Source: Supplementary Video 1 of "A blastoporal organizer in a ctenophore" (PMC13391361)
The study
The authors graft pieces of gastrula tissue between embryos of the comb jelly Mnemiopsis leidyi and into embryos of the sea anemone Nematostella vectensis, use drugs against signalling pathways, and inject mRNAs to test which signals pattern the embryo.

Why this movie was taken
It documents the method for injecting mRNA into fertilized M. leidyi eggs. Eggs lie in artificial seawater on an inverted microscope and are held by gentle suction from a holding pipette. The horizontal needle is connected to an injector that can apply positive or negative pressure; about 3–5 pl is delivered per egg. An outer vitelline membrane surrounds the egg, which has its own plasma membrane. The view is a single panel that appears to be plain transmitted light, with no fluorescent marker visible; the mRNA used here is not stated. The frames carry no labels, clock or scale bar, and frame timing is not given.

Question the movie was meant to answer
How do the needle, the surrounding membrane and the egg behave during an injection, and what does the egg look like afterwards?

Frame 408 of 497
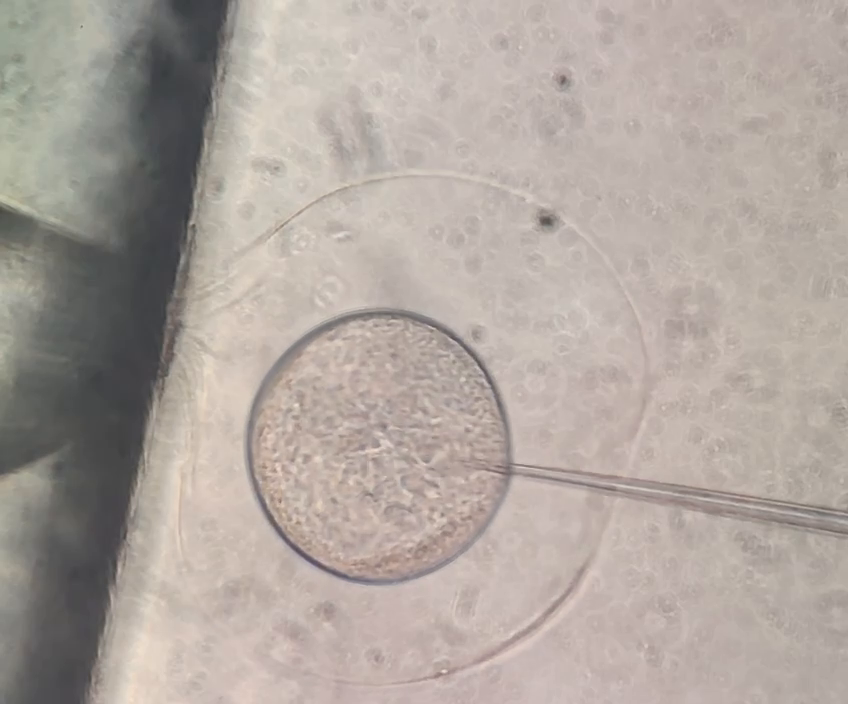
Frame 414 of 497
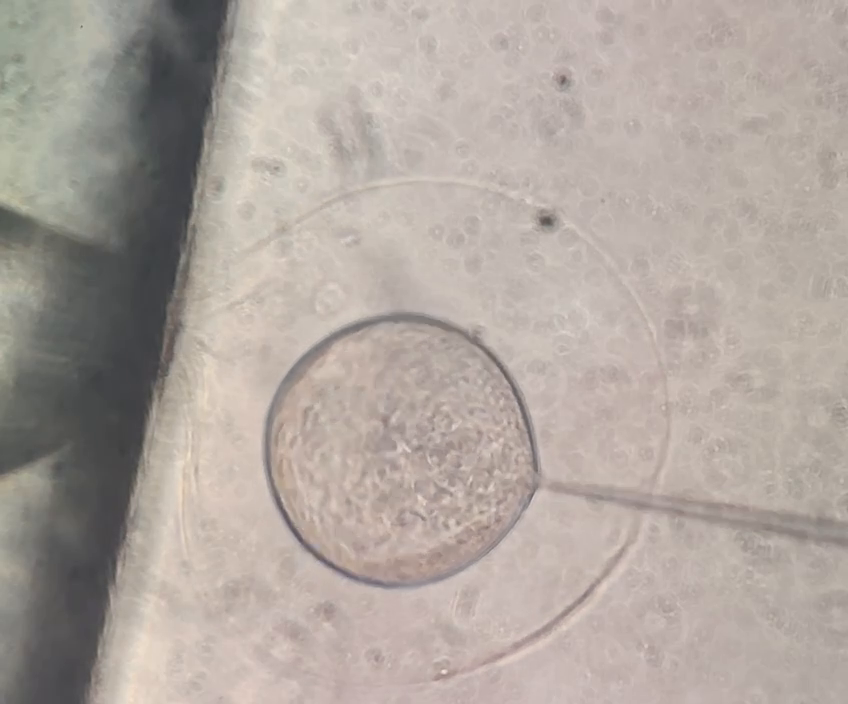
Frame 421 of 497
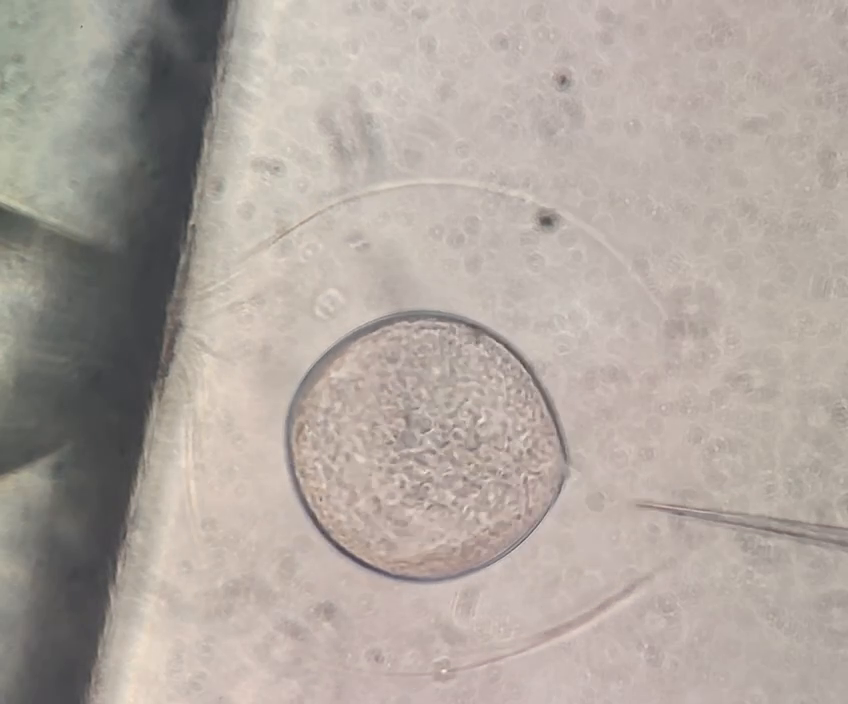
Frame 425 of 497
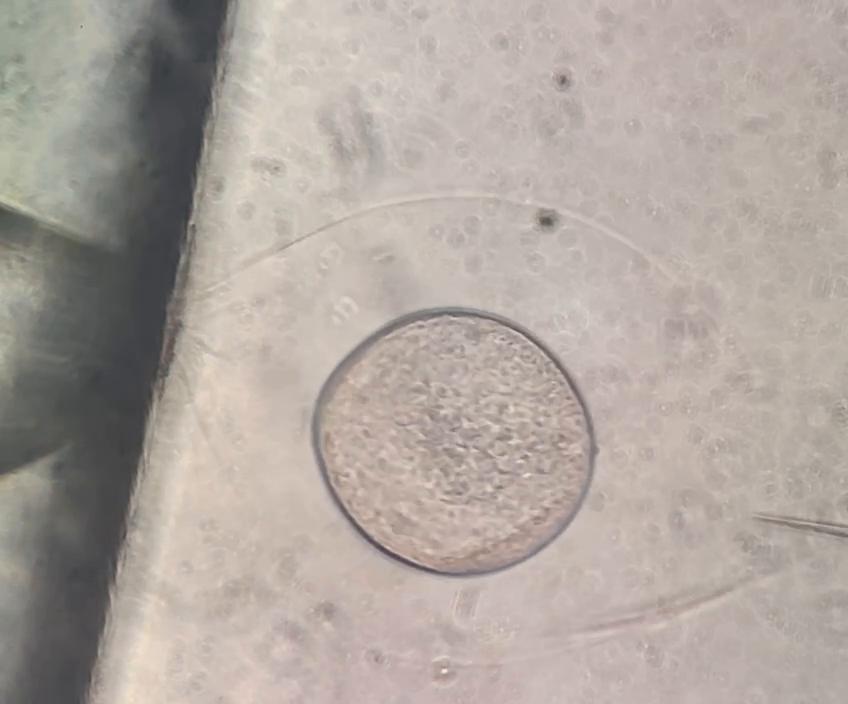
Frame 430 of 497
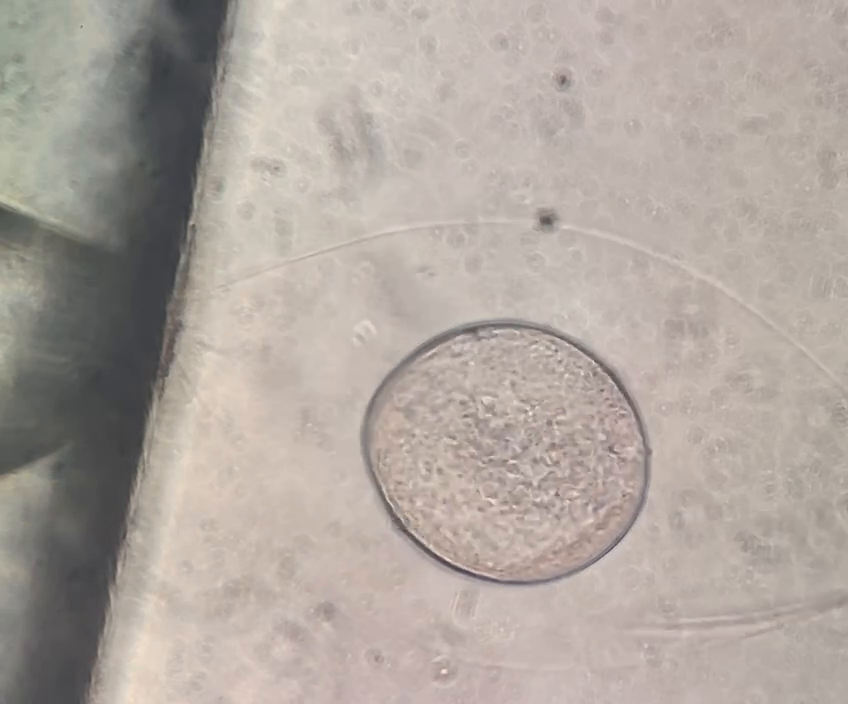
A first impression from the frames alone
The disturbed zone changes from a small star to a broad, lasting mosaic after the needle has left. Frames show a compact star at the tip in 397, streaks with arcs in 411, and a mosaic of pale-edged rounded outlines across much of the central yolk from 440 to 482, while the outer yolk and granular band look little changed. The pattern therefore seems to broaden after delivery, although motion blur between 421 and 430 hides intermediate steps. Inference: fluid may seep from a few clefts into many gaps between vesicles, as in poroelastic redistribution. Withdrawal shear may have spread it mechanically. Dilution or calcium entry could also make vesicles swell, round up or fuse.

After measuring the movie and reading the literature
Injected egg's yolk disturbance widens during needle withdrawal
In the one comb jelly egg filmed, a small star made in the yolk by an injection pulse widened, mainly toward the needle, into a lasting mosaic, and most of the widening that could be tracked came while the needle was being pulled back, not after it had left; why it widened is not settled.

This rests on one egg and one pulse. The tests that would settle the mechanism, a dye in the injected liquid and a needle held still after the pulse, cannot be run here. The one mechanical test that could be run, whether the most stretched yolk gains most texture, came out against it.

What is seen is clear. A pale patch appears at the tip in frame 392 and grows into a branched star by 404 with the needle still. Nearby yolk moves outward 5-6 pixels, distant yolk about 2. The star is a real opening in the yolk.

The first reader is right that the disturbed zone becomes wider and lasts. Central texture relative to far-side yolk is 0.93 in the round egg before and 1.47-1.56 afterwards, while far-side texture is similar, so focus does not explain it.

The timing needs correction. Following the same yolk, a ring 30-60 pixels from the star goes from 1.00 at 395 to 1.19 at 404 and 1.50 at 410, then shows no trend to 421. The needle starts back at about 405 and is free only at 420-421. About three-fifths of the tracked gain thus falls in the first frames of withdrawal. It is one-sided: 6 of 12 sectors, all facing the needle, gain 0.34-0.59, and the others little. In 7 of 7 earlier windows, with the egg moving but no pulse, the ring stayed at 0.94-1.12, although none included a full withdrawal.

After exit the core and ring stay within 6% of their level at 434. Two things speak against complete standstill: needle-side outer yolk rises 13-15%, and fine contrast in the ring creeps up. Frames 421-434 could not be tracked, so a modest late rise there is possible. The large apparent leap is mostly sharpness returning after blur.

I infer that liquid fills gaps between yolk bodies and, during withdrawal, spreads on the needle side by outflow from the retreating tip, backflow or drag. Permeation begun by the pulse is the main rival, since the ring was already rising. Slow seepage after exit is at most a minor part. Vesicle swelling or fusion is not needed, as edges become finer, but is not excluded.

The paper describes the procedure, not this response. Liquid permeating the solid phase of cytoplasm is known in cultured cells (PMC13008352). What is left is a modest, perhaps expected, example in one egg.

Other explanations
1. Pressure-driven permeation that would have widened the zone anyway, withdrawal only coincident (0.25). For: the ring was already rising from 400. Against: the withdrawal-time gain is confined to the needle side (6 of 12 sectors); but upward sectors 240-270 were already at 1.7-1.9 by 404, so the pulse alone can reach this distance.

2. Slow redistribution after the needle has left, the original title (0.08 as the main cause). Against: core and ring stay within 0.96-1.06 at 434-493. For: needle-side outer yolk rises 13-15%, fine-band ratio 1.32 to 1.41, and 421-434 is untracked.

3. Dilution- or calcium-driven swelling, rounding or fusion (0.07). For: lasting, rounded outlines. Against: central correlation half-width falls from 2.9 to 2.2 to 1.8-1.95 px, so no enlargement is detected. Single vesicles were not measured and there is no indicator, so it is not excluded.

4. Focus, rotation or a different plane of the disturbed volume coming into view as the egg rounds up (0.05 alone). Against: same yolk tracked, similar far texture before and after. A contribution at 404-410, when shape changes fastest, cannot be excluded.

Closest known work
PMC13008352 (passages opened), the nearest: pressure injection into cultured cells; liquid progressively permeates the solid phase, with a lag proportional to distance, following Darcy's law. Same: liquid entering at a tip spreads outward through a porous cytoplasm. Left as new: the visible cleft-then-mosaic pattern in a ctenophore egg, its needle-side widening at withdrawal, and its persistence, in one egg.
PMC7441587 (passages opened): mRNA and dextran injected into uncleaved M. leidyi eggs, protein seen about 4 h later; no immediate yolk response in those passages.
PMC8607826 (passages opened): zebrafish oocyte injection artefacts, mostly fluorescence; no such pattern in those passages.
PMC9893035 (search opening only): theory of fluid-driven cracks in poroelastic bodies, not cells.
PMC10284390 (search opening only): natural yolk granule fusion in zebrafish oocytes.
Other searches gave nothing closer; older egg-injection literature is largely outside this search.

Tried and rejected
Stretch as driver: the overall coincidence (about 1.10 on the needle side, 1.06 far) looked supportive, but the point-by-point test failed, so the claim was withdrawn. Contrast-threshold area rejected for timing: blur at 405-431 pushes it near zero and makes a false jump at 432. Ratio-to-far threshold peaks in blurred frames (0.40 at 425). Brightness-drop area (0 to 0.24 by 404, 0.43 at 418, then 0.16-0.3) is confounded by shape and illumination. Red-minus-blue colour was uninformative. Projected egg area rises 2.9% over 392-404 and ends about 3.6% above the start; the dent is not resolved and the egg may flatten, so no volume is claimed. A check gave no output (presumably timed out) and was split into 35-37. No time base or scale bar, so no speeds.

